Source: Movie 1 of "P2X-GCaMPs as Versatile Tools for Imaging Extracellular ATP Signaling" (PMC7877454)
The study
The authors build sensors by fusing ATP-gated, calcium-permeable P2X channels to calcium indicators, and test them in HEK cells and in cultured mouse neurons.

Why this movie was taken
It is part of the test of one sensor, PG6 (rat P2X2 with GCaMP6s at its C-terminal tail), in neurons. Primary hippocampal neurons from newborn C57Bl/6J mice carry PG6 from a lentivirus with the CaMKIIα promoter and are imaged at 15–18 days in vitro. By design, GCaMP6s should brighten when calcium enters through the opened channel. Single panel, epifluorescence, 20x water-immersion objective, acquired at 1 Hz. Several ATP concentrations are perfused for 10 s each, at least 2 min apart. The concentration is written in white for 1 min before each application and in yellow during it. Pseudo-colour runs from dark blue (low) to white (high); the caption says F/F0, but the printed scale reads 11 to 182, so its unit is unclear. The timer shows real time (apparently min:s), 00:03 to 08:16. Scale bar 5 µm.

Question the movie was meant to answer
Does PG6 fluorescence in neurons change when ATP is applied, at which concentrations, where in the cells, and with what time course?

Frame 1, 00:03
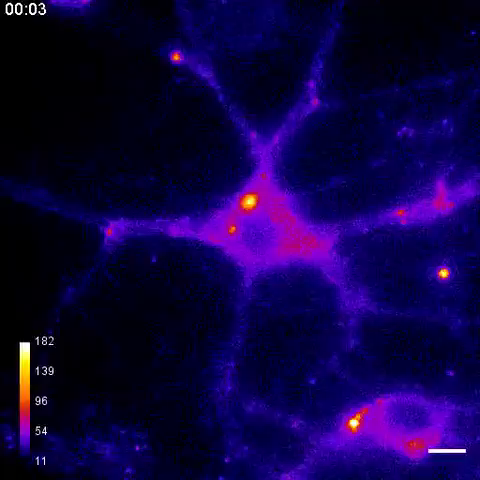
These hippocampal neurons, probably excitatory given the CaMKIIα promoter, carry an ATP-gated channel with a calcium indicator on its tail. P2X2 is a trimer. When ATP binds between its subunits outside the cell, a pore opens that passes sodium and calcium, and the tethered GCaMP6s should bind the calcium entering beside it and brighten. The perfusions will test which ATP doses do this, and where. Because the current also depolarises the neuron, voltage-gated calcium channels could add to the signal, as could spontaneous activity.

No ATP is labelled yet, so this is the baseline. One neuron extends several branching processes, probably mostly dendrites, from its soma, and part of a second neuron lies nearby. PG6 is dim in the processes and brighter in the somata, where a darker, rounded region marks each nucleus. That fits a membrane protein held in ER, Golgi and plasma membrane, though epifluorescence cannot separate surface from internal pools. The intense puncta in somata and processes are probably sensor clustered in endosomes or lysosomes, or autofluorescence. Such uneven brightness at rest looks like raw intensity rather than F/F0, so it partly reflects sensor amount and cell thickness. One frame cannot show whether calcium is steady.

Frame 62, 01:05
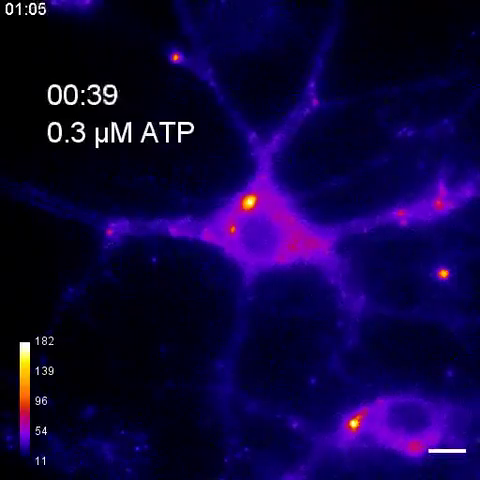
The neurons are still at rest: the 0.3 µM label is counting down with 39 s to go, so no ATP has been applied yet. PG6 shows no rise in either soma or along the dendrites. This suggests that most channels are closed and that neither ATP released by the culture nor spontaneous firing is raising calcium enough for the sensor to show it. GCaMP6s decays over a second or more, so bursts would probably last long enough to notice, although very weak or brief transients could still be missed.

PG6 dims slightly over the minute, by about 5% in the main soma and 13% in the second. The isolated punctum outside the cells also loses roughly a fifth of its brightness. Because that loss includes a structure outside the neurons, bleaching or a slow focus change is likelier than a fall in resting calcium. The larger bright puncta barely move, which fits sensor held in stationary organelles or aggregates better than in vesicles under active transport. Responses should therefore be judged against a gently falling baseline.

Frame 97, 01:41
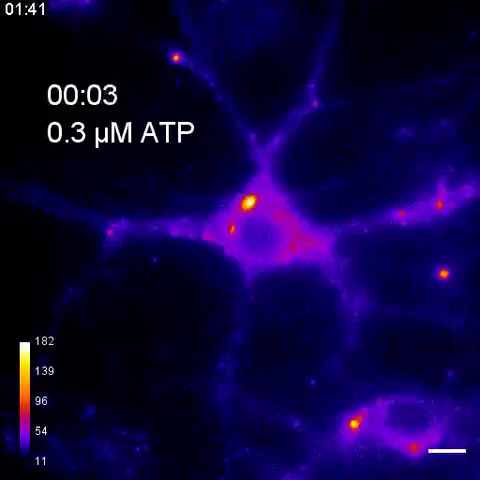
The neurons stay at rest right up to the first application, with 3 s left before 0.3 µM ATP. PG6 holds almost the same level in both somata and along the dendrites at every moment compared, a few seconds apart. This strengthens the earlier reading: neither sustained channel opening nor prolonged bursting is visibly raising calcium around the sensor, although single brief transients could still slip between these moments. The cells therefore enter the test with a quiet baseline and at most a slight further fade, as expected from bleaching. The loss of fine dendritic texture in the last frame is probably video compression rather than sensor leaving the membrane.

In other work, P2X2 currents are half-maximal at several micromolar ATP or more, so 0.3 µM should open only a small fraction of channels. A response here would probably be weak, unless GCaMP6s beside the pore detects even that small calcium entry.

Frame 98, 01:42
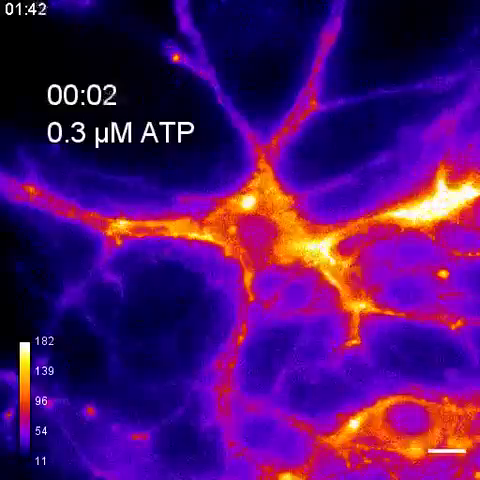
Calcium rises abruptly around PG6 throughout the neurons, within one second and with 2 s still left on the countdown to the labelled application. PG6 slightly more than doubles in both somata, rises three- to fourfold in the dendrites, and reveals fine processes, all pointing to cell-wide calcium entry. The thick dendrite beside the main soma reaches the top of the scale. Several dim rounded bodies below and beside the main soma, nearly invisible at rest, light up in the same second. They are probably other neurons with little sensor or out of focus, so the event spans a local group of cells. The nucleus stays darker than the cytoplasm, as expected for a membrane-tethered sensor. Two isolated puncta barely change, so they are probably autofluorescence or sensor shielded from cytosolic calcium.

The cause is uncertain. Cultures of this age often fire synchronised bursts, and voltage-gated calcium channels would then light many cells together. Alternatively, ATP arrived slightly ahead of the label, opening P2X2 and perhaps triggering firing. Decay before the label switches would favour a burst; a rise lasting through the application would fit ATP better, without excluding firing. The quiet baseline noted a second ago no longer holds.

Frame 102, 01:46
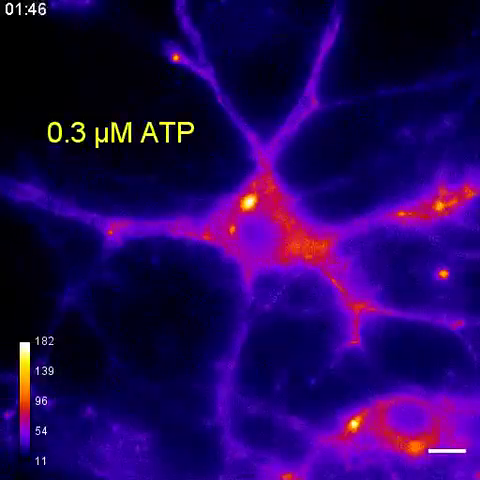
The main neuron is clearing the calcium that surged before the application, while the second neuron peaks slightly later. PG6 in the second soma keeps rising to 01:43 and then falls; in the main soma and the dendrites it falls from 01:42 on, losing half the surge within about 3 s. Most of that loss comes before 0.3 µM ATP is labelled at 01:45. Decay that begins ahead of the label favours a brief, spontaneous network burst, with calcium entering through voltage-gated channels. P2X2 desensitises slowly in other work (PMC5979340), so ATP that had arrived early and stayed should have held the signal up. A stray early pulse cannot be excluded.

Fine processes and the long dendrites fade early. Thin processes have more membrane per volume, so pumps and exchangers probably clear them faster. Slow calcium release from GCaMP6s also shapes the decay over seconds.

No new rise appears in the first moments of 0.3 µM. That suggests little channel opening so far, but perfusion delay or the falling tail could hide a small response.

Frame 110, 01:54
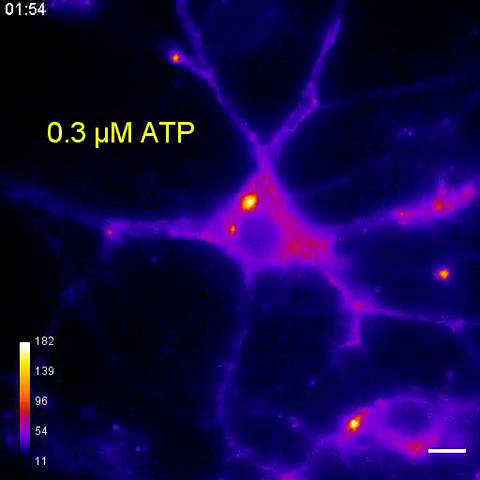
The neurons clear most of the surge and then, at 01:52 during the 0.3 µM application, show a second, much smaller calcium rise. PG6 falls quickly until about 01:48 and more slowly to 01:51. It then steps up within one second in the main soma, the thick and branched dendrites, the finer processes and the dim neighbouring cell bodies. The step is about an eighth of the first surge in the thick dendrite and less in the somata, least in the second. It has decayed by 01:54 to about its 01:51 level. The isolated punctum does not follow it, so a lamp or focus shift cannot explain it.

Such a synchronous, abrupt and brief rise fits a short burst of firing better than a sustained P2X2 current. ATP at 0.3 µM may have raised excitability enough to permit it, or it may be spontaneous. It also comes 10 s after the first surge, the length of one application, so a solution change could have triggered it. Apart from this step, PG6 shows no climb or sustained phase under 0.3 µM, so few P2X2 channels are probably open.

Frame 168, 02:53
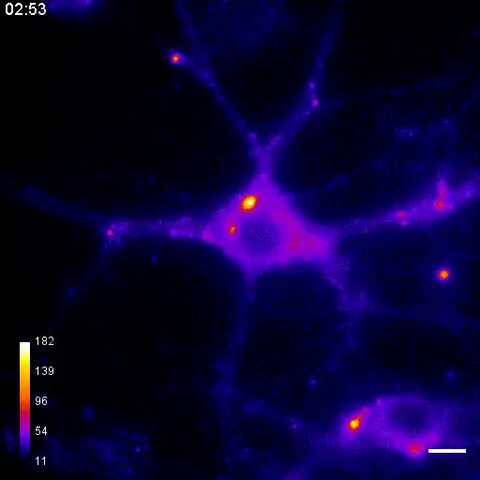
The neurons return to rest within about 8 s of 01:54, as the small second transient clears and the 0.3 µM application ends, and then stay quiet. PG6 falls most in the thin, branched dendrite beside the main soma and in other fine processes, and less in the two somata. The isolated punctum changes little over those seconds, which argues against a focus shift as the main cause.

The fall simply continues the decay that followed 01:52, so pumps and exchangers clearing a brief calcium load are enough to explain it. Weak P2X2 entry that stopped at washout could add to it, but nothing here requires that, so 0.3 µM remains at best an ambiguous response.

PG6 settles slightly below its level before the first surge in both somata and the dendrites and stays there from 02:04 to 02:53. A lasting step of that kind fits bleaching or slow focus drift better than a calcium undershoot. No further burst appears in this minute.

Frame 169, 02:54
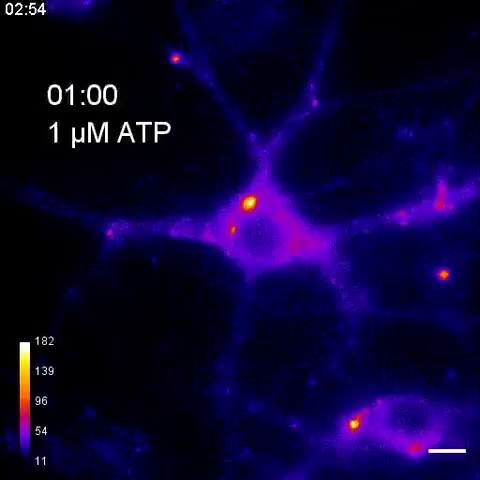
The neurons remain at rest, and no ATP is being applied: the 1 µM label has just begun its one-minute countdown, so the application is due at about 03:54. PG6 holds its level from one second to the next in both somata and along the dendrites. The slight differences in fine processes and puncta are too small and scattered to indicate a calcium change.

The cells have now had about a minute since the 0.3 µM application, and the wait before the next dose gives ATP time to wash out, P2X2 time to close and the neurons time to restore calcium. The quiet state suggests this recovery is largely complete. The earlier burst came just before the 0.3 µM application, so the coming minute also matters as a control: a response to 1 µM will be convincing only if it starts after ATP arrives and outlasts a spontaneous transient.

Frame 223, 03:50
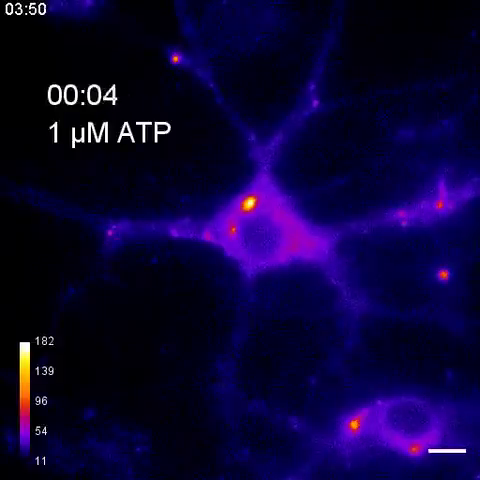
The neurons stay at rest through the countdown, with 4 s left before 1 µM ATP. PG6 shows no rise in either soma or along the dendrites at moments about 10 s apart. A burst like the one at 01:42 took more than 8 s to clear, so another would probably have left a visible tail; shorter or weaker transients could be missed. Most P2X2 channels therefore appear closed, with calcium entry and extrusion in balance.

PG6 fades slightly in the thick dendrite beside the main soma and in several puncta, including the isolated one outside the cells. Because that punctum barely followed calcium earlier, bleaching or slight focus drift is likelier than falling calcium.

The next seconds also test the 01:42 event, which began about 3 s before its label switched. A second rise with the same lead would point to ATP arriving ahead of the label, and weaken the spontaneous-burst reading.

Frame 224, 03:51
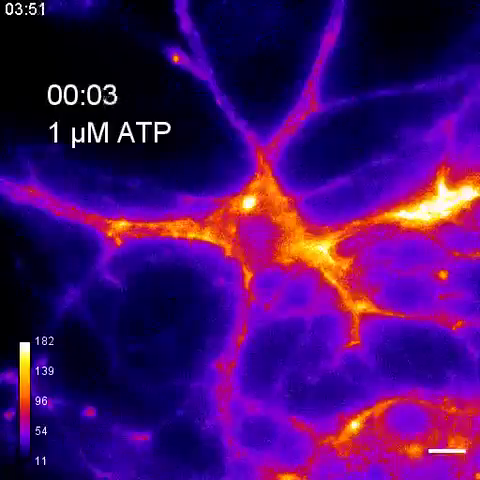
Calcium again rises around PG6 throughout both neurons within one second, this time 3 s before the labelled 1 µM application. PG6 roughly doubles in the main soma and rises proportionally more in its dendrites. The long dendrite opposite the thick one goes from barely visible to strongly lit, the thick dendrite reaches the top of the scale, and fine neighbouring processes appear. The isolated punctum hardly changes, so a focus or lamp shift is unlikely.

This surge has nearly the same lead as the 01:42 event, which weakens my earlier spontaneous-burst reading: two unrelated bursts would be unlikely to share that timing. ATP probably reaches the cells before the label switches, opening P2X2 and depolarising the neurons. The speed and extent suggest that firing and voltage-gated calcium channels amplify the entry. A disturbance from solution switching could also trigger firing. The decay will help: a sustained phase lasting until washout would favour ATP-driven entry.

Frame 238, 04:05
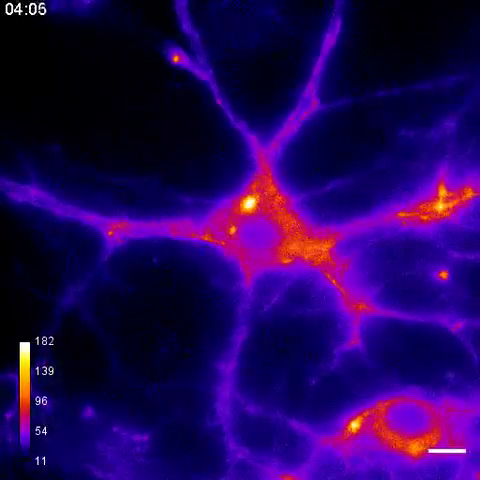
Calcium peaks a second or two after onset and then falls, but far more slowly than in the first episode. PG6 in the main soma rises a little further to 03:52; the second soma climbs from a weak start to its peak at 03:53, about 1 s later. The label switches to active application at 03:55, while both are already falling.

The decay then slows to a shoulder, clearest in the branched dendrite, which is almost flat from about 03:59 to 04:02. About 10 s after onset roughly half of the peak rise remains in most regions, where only about a tenth remained just before the small second rise at 0.3 µM. From about 04:03 the fall in the main neuron steepens again. The isolated punctum follows none of this, so it reflects calcium.

An early peak with a held phase fits two components: a burst of firing, then continued entry through P2X2, or firing it sustains, while ATP is present. The steeper fall comes 12 s after onset, close to the end of a 10 s application that arrived early. Slower clearance of a larger load could contribute, but would not readily produce a shoulder followed by a faster fall.

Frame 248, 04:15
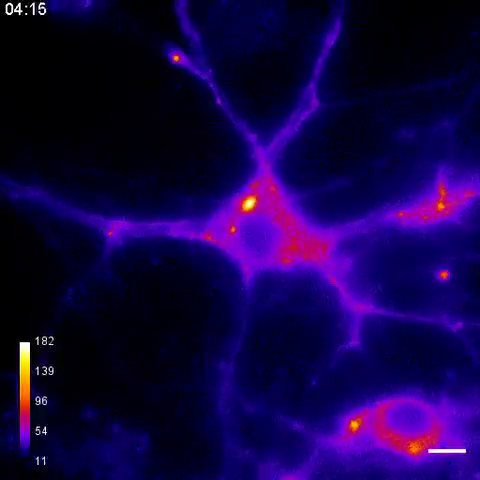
The neurons move back toward rest after the 1 µM application ends, as calcium extrusion outpaces whatever entry remains. The fall that steepened around 04:03 continues through these 10 s in both somata and all processes, with no second rise. It is slower in the second soma than in the main neuron. The long dendrite that emerged in the surge is nearly invisible again at 04:15, and the fine processes around it have faded. The isolated punctum dims far less, so this is not mainly bleaching or a focus shift.

The signal still present at 04:05, some 14 s after the surge began, is long for GCaMP6s unbinding after one brief burst. Its loss after a shoulder, around the end of the application, favours P2X2 entry, or firing it sustained, during ATP. P2X2 current decays fairly quickly after washout in other work (PMC5979340), so the gradual fall probably reflects bath exchange, calcium clearance and sensor unbinding together. A slow recovery from the initial surge could still contribute.

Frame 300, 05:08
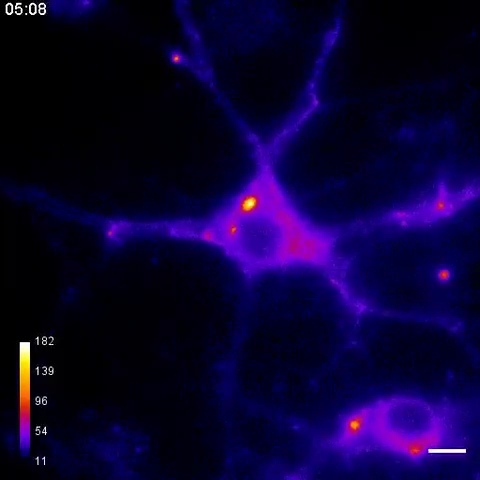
The neurons complete a slow recovery from the 1 µM episode and then stay near rest. At 04:15 they were still clearly above baseline: PG6 keeps falling in both somata and the thick dendrite, mostly by 04:24 in the main neuron and later in the second soma, then more gently until about 04:40, and is nearly flat to 05:08. The isolated punctum changes little, so most of the early fall is calcium leaving; bleaching may add to the faint later fade.

Calcium thus takes roughly 30–40 s after the application to settle, against about 10 s after 0.3 µM. GCaMP6s unbinding alone is too fast for such a tail. Lingering ATP could keep some P2X2 channels open, or a larger calcium load could be leaving slowly through mitochondrial uptake and release. In a P2X2-expressing neuronal line, basal calcium stayed raised after ATP washout, and a blocker of mitochondrial sodium–calcium exchange prevented this (PMC5979340). The longer tail suggests a dose-dependent contribution from ATP.

The branched dendrite ends slightly sharper and brighter than before this episode, which probably reflects a small focus change as well as any remaining calcium.

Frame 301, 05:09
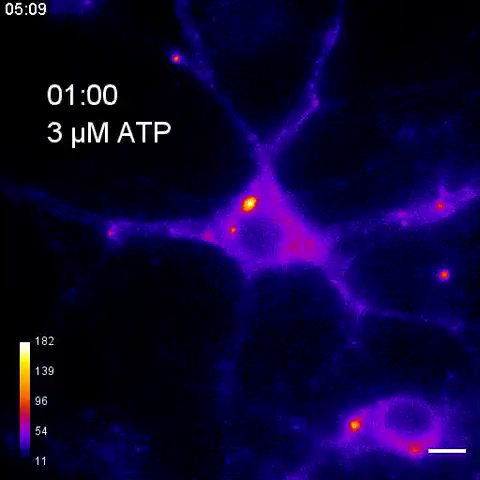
The neurons stay at rest as the one-minute countdown to 3 µM ATP begins, with the application due at about 06:09. PG6 holds its level from one second to the next in both somata and along the dendrites, and the faint differences in texture are too small and scattered to be calcium signals. Calcium entry and extrusion therefore appear balanced again after the long recovery from 1 µM.

The coming dose can help separate the two explanations for the earlier surges. If solution switching triggers firing, a surge should again begin about 3 s early and be similar in size whatever the ATP dose. If P2X2 opening contributes, 3 µM, which is nearer the channel's half-maximal range in other work, should give a higher or longer phase after the peak. Firing triggered by ATP could be all-or-none, so peak height alone would be a poor guide to channel opening.

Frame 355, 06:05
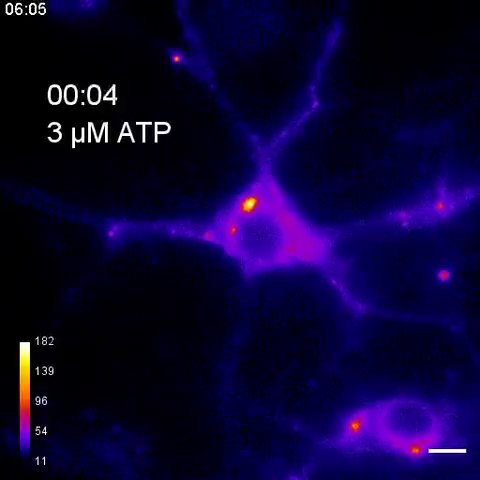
The neurons stay at rest for nearly the whole countdown to 3 µM ATP, with 4 s left. PG6 shows no rise in either soma or along the dendrites at moments 9–10 s apart, and a surge like the earlier two would probably have left a visible tail, so calcium entry and extrusion appear balanced. No such surge has been seen in any of the three countdowns until about 3 s before the label switches, which further ties those events to the perfusion rather than to chance network firing.

PG6 fades slightly and gradually in the main soma, the dendrites and several puncta. The isolated punctum dims as well, and it barely followed calcium before, so bleaching or slight focus drift is likelier than a further fall in calcium. The final clearance of the 1 µM load could add a little in the dendrites. The response to 3 µM therefore starts from a slightly lower baseline, and raw peak heights will somewhat understate it against earlier doses.

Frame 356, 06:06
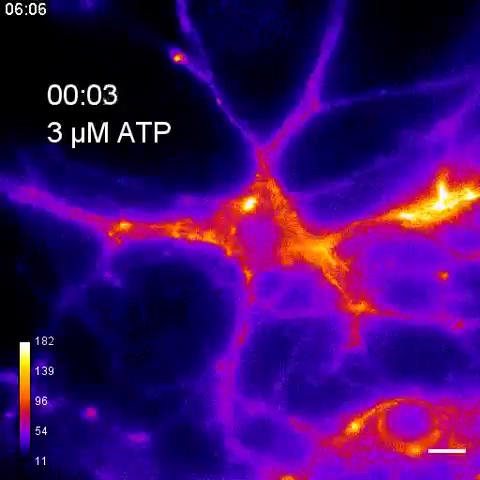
Calcium rises around PG6 throughout both neurons within one second, 3 s before the labelled 3 µM application by its countdown. With nearly the same lead now seen three times, the rises are almost certainly tied to perfusion, so calling the 01:42 event a spontaneous burst now looks wrong. ATP may reach the cells before the label switches, or the solution switch itself may trigger firing.

PG6 nearly doubles in both somata and rises several-fold in the long dendrite and in a descending process that was nearly invisible. The dim neighbouring cell bodies light up again too. Calcium diffusing from the soma would take far longer to travel this far, so it probably enters all along the membrane, through P2X2, voltage-gated channels or both. The isolated punctum hardly changes, which argues against a focus or lamp shift.

The first-second rise is no larger than at the lower doses and, in the main soma, somewhat smaller. Bleaching or chance timing within the first second could account for that. An onset that does not grow with dose fits a nearly all-or-none burst; a dose effect, if present, should appear in the later peak or the decay.

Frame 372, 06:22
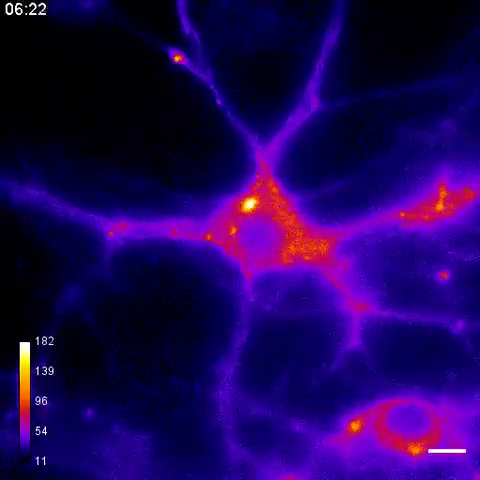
The neurons peak together and then lower calcium, with part of the rise held through the 3 µM application. PG6 climbs further after 06:06 and reaches its maximum at 06:07 in both somata, so the second neuron does not lag measurably this time. The label switches at 06:10, while both are falling. PG6 then falls quickly until about 06:14, most in the thick dendrite and the fine processes. The isolated punctum changes little, so most of this is calcium leaving.

From 06:14 to 06:21 the decline slows almost to a plateau, flattest in the descending process and the branched dendrite, with roughly 40–60% of the peak rise remaining. At 06:22, 2–3 s after the label ends, PG6 drops in one step in every region of the neurons. This shoulder resembles the one at 1 µM but lasts longer, and nothing like it appeared at 0.3 µM. It probably reflects P2X2 entry, or firing it sustains, balancing extrusion until ATP washes out, though slow clearance could contribute.

The early peak is no higher than at lower doses, which fits a burst triggered by ATP or by the solution switch. The held phase is the part that depends on which application was given.

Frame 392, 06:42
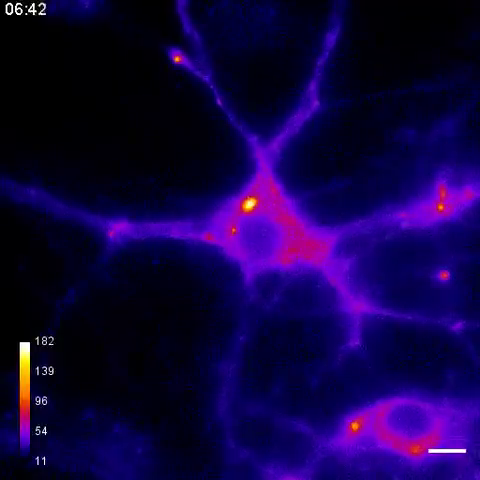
The neurons continue to clear calcium after the 3 µM application, with no second rise. PG6 falls smoothly in both somata, the thick dendrite and the fine processes, faster until about 06:32 and more gently to 06:42. The descending process that lit up in the surge is again faint. The isolated punctum and the brightest punctum in the main soma hold nearly steady, so bleaching or focus drift can account for little of this.

The slowing decline fits extrusion pumps and exchangers working against a shrinking calcium excess. Recovery is slower than after 1 µM: about 36 s after onset the main soma still holds about a fifth of its peak rise, against about a tenth at the same time then. The tail lasts over 20 s after the application, too long for GCaMP6s unbinding alone. Lingering ATP, mitochondria releasing stored calcium, or both probably prolong it. The slower recovery strengthens the suggestion that the tail grows with dose, although load accumulated over repeated surges would look the same.

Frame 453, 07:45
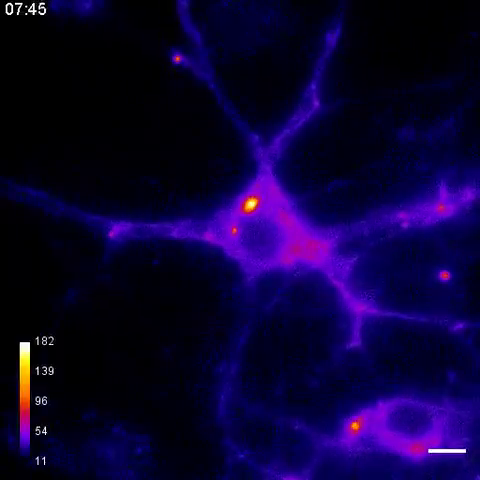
The neurons are still slowly clearing the calcium load from the 3 µM episode, with no second rise. PG6 falls gently in both somata, the dendrites and the descending process. The decline slows after about 07:14 but does not stop, and the second soma loses about as much from then to 07:45 as it did from 06:42 to 07:14. The isolated punctum and the brightest somatic punctum change much less, so most of the loss is probably calcium leaving, with some bleaching. Puncta at the tip of a thin side branch and in the thick dendrite dim along with the cytosol, so they probably contain, or sit over, sensor exposed to cytosolic calcium.

The main soma takes about 48 s from onset to fall to a tenth of its peak rise and the second soma about 64 s, against 36 and 45 s at 1 µM. The longer tail fits lingering ATP or greater mitochondrial loading, though accumulated load from repeated surges could do the same.

The branched dendrite keeps a higher level than before 3 µM. Its edges are also sharper, so a focus change probably contributes.

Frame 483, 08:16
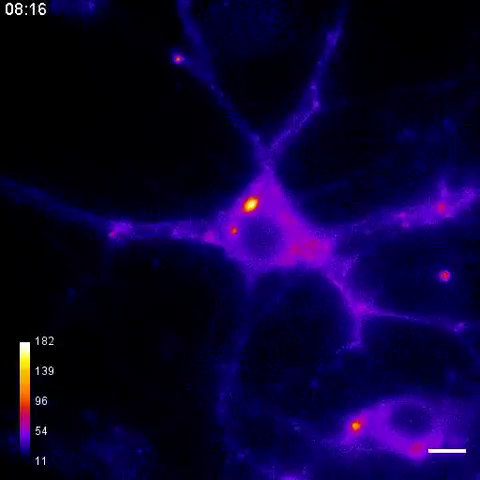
The neurons come to rest by the end of the movie, with calcium entry and extrusion close to balance. PG6 drifts down very slightly in both somata until about 08:00 and is then flat, and no rise appears without a perfusion. Both somata are back at or below their level before 3 µM. The thick and long dendrites, the descending process and above all the branched dendrite remain somewhat brighter than then. A little calcium could linger in these processes, but the branched dendrite has also become sharper, so focus drift explains at least part of it.

Across the movie, PG6 brightened in somata and processes around all three applications and largely recovered each time, so the sensor stays functional and the cells are not overloaded with calcium. The similar abrupt onsets suggest firing triggered by perfusion. The held phase at 1 and 3 µM, scarcely present at 0.3 µM, and the longer recoveries suggest an added ATP-dependent entry. If ATP arrived 3–4 s before its label, it probably also left early, so label-based washout timings are approximate. Without an ATP-free solution switch or a P2X2 blocker, this movie cannot separate direct channel entry from triggered firing.

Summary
These hippocampal neurons carry PG6, in which ATP should open P2X2 and GCaMP6s on its tail should report the calcium that follows. Depolarisation can add calcium through voltage-gated channels. The cells were quiet from 00:03 to 01:41, then calcium rose throughout somata, dendrites and dim neighbouring cells within one second at 01:42, 03:51 and 06:06. Each surge began 3–4 s before the label for 0.3, 1 or 3 µM ATP became active. Its first-second size did not grow with dose, so the onset is probably firing, triggered by ATP arriving early or by the solution switch. The decay differed. At 0.3 µM half the rise was gone in about 3 s, and a small second transient followed at 01:52. At 1 and 3 µM roughly half remained 10 s after onset, as a shoulder that ended near washout, which suggests continued ATP-driven entry. The main soma fell to a tenth of its peak rise about 12, 36 and 48 s after onset. By 08:16 both somata were back to their level before 3 µM; the branched dendrite was still brighter, at least partly through focus drift.

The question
The movie answers this partly. PG6 brightened around all three applications, 0.3, 1 and 3 µM, in both somata and along dendrites and fine processes (01:41–01:42, 03:50–03:51, 06:05–06:06). It rose within a second, peaked within about 2 s and decayed over about ten seconds to more than a minute. No surge was seen away from an application. Onset and peak did not grow steadily with dose, whereas the held phase appeared at 1 and 3 µM and recovery lengthened, though the ascending order confounds dose with repetition. The early onset and the lack of an ATP-free switch leave ATP-gated entry unproven, and no threshold can be set from two neurons.

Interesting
1. PG6 around the nucleus brightens with the rest of the cell (second soma, 04:05). Sensor on internal membranes probably reports bulk cytosolic calcium, not only flow through its own pore. Moderately sure. Test: TIRF or confocal imaging with a surface tag, and a pore-dead P2X2.

2. A brief, small calcium rise spans the main neuron and dim neighbours at 01:52, 10 s after the 0.3 µM surge began and so one application length later. It could be a second burst, or a response to the solution switching back. The event is clear, its cause unknown. Test: mock switches without ATP, and TTX with synaptic blockers.

3. The shoulder and the lengthening recovery at 1 and 3 µM could come from P2X2 current, lingering ATP, mitochondrial calcium release or cumulative load. In P2X2-expressing cells elsewhere, mitochondrial release kept calcium raised after washout (PMC5979340). Fairly sure of the slowing, unsure of its cause. Test: randomise doses, block P2X2, add apyrase after washout, image mitochondrial calcium, and use a calcium-independent reference dye to check focus.

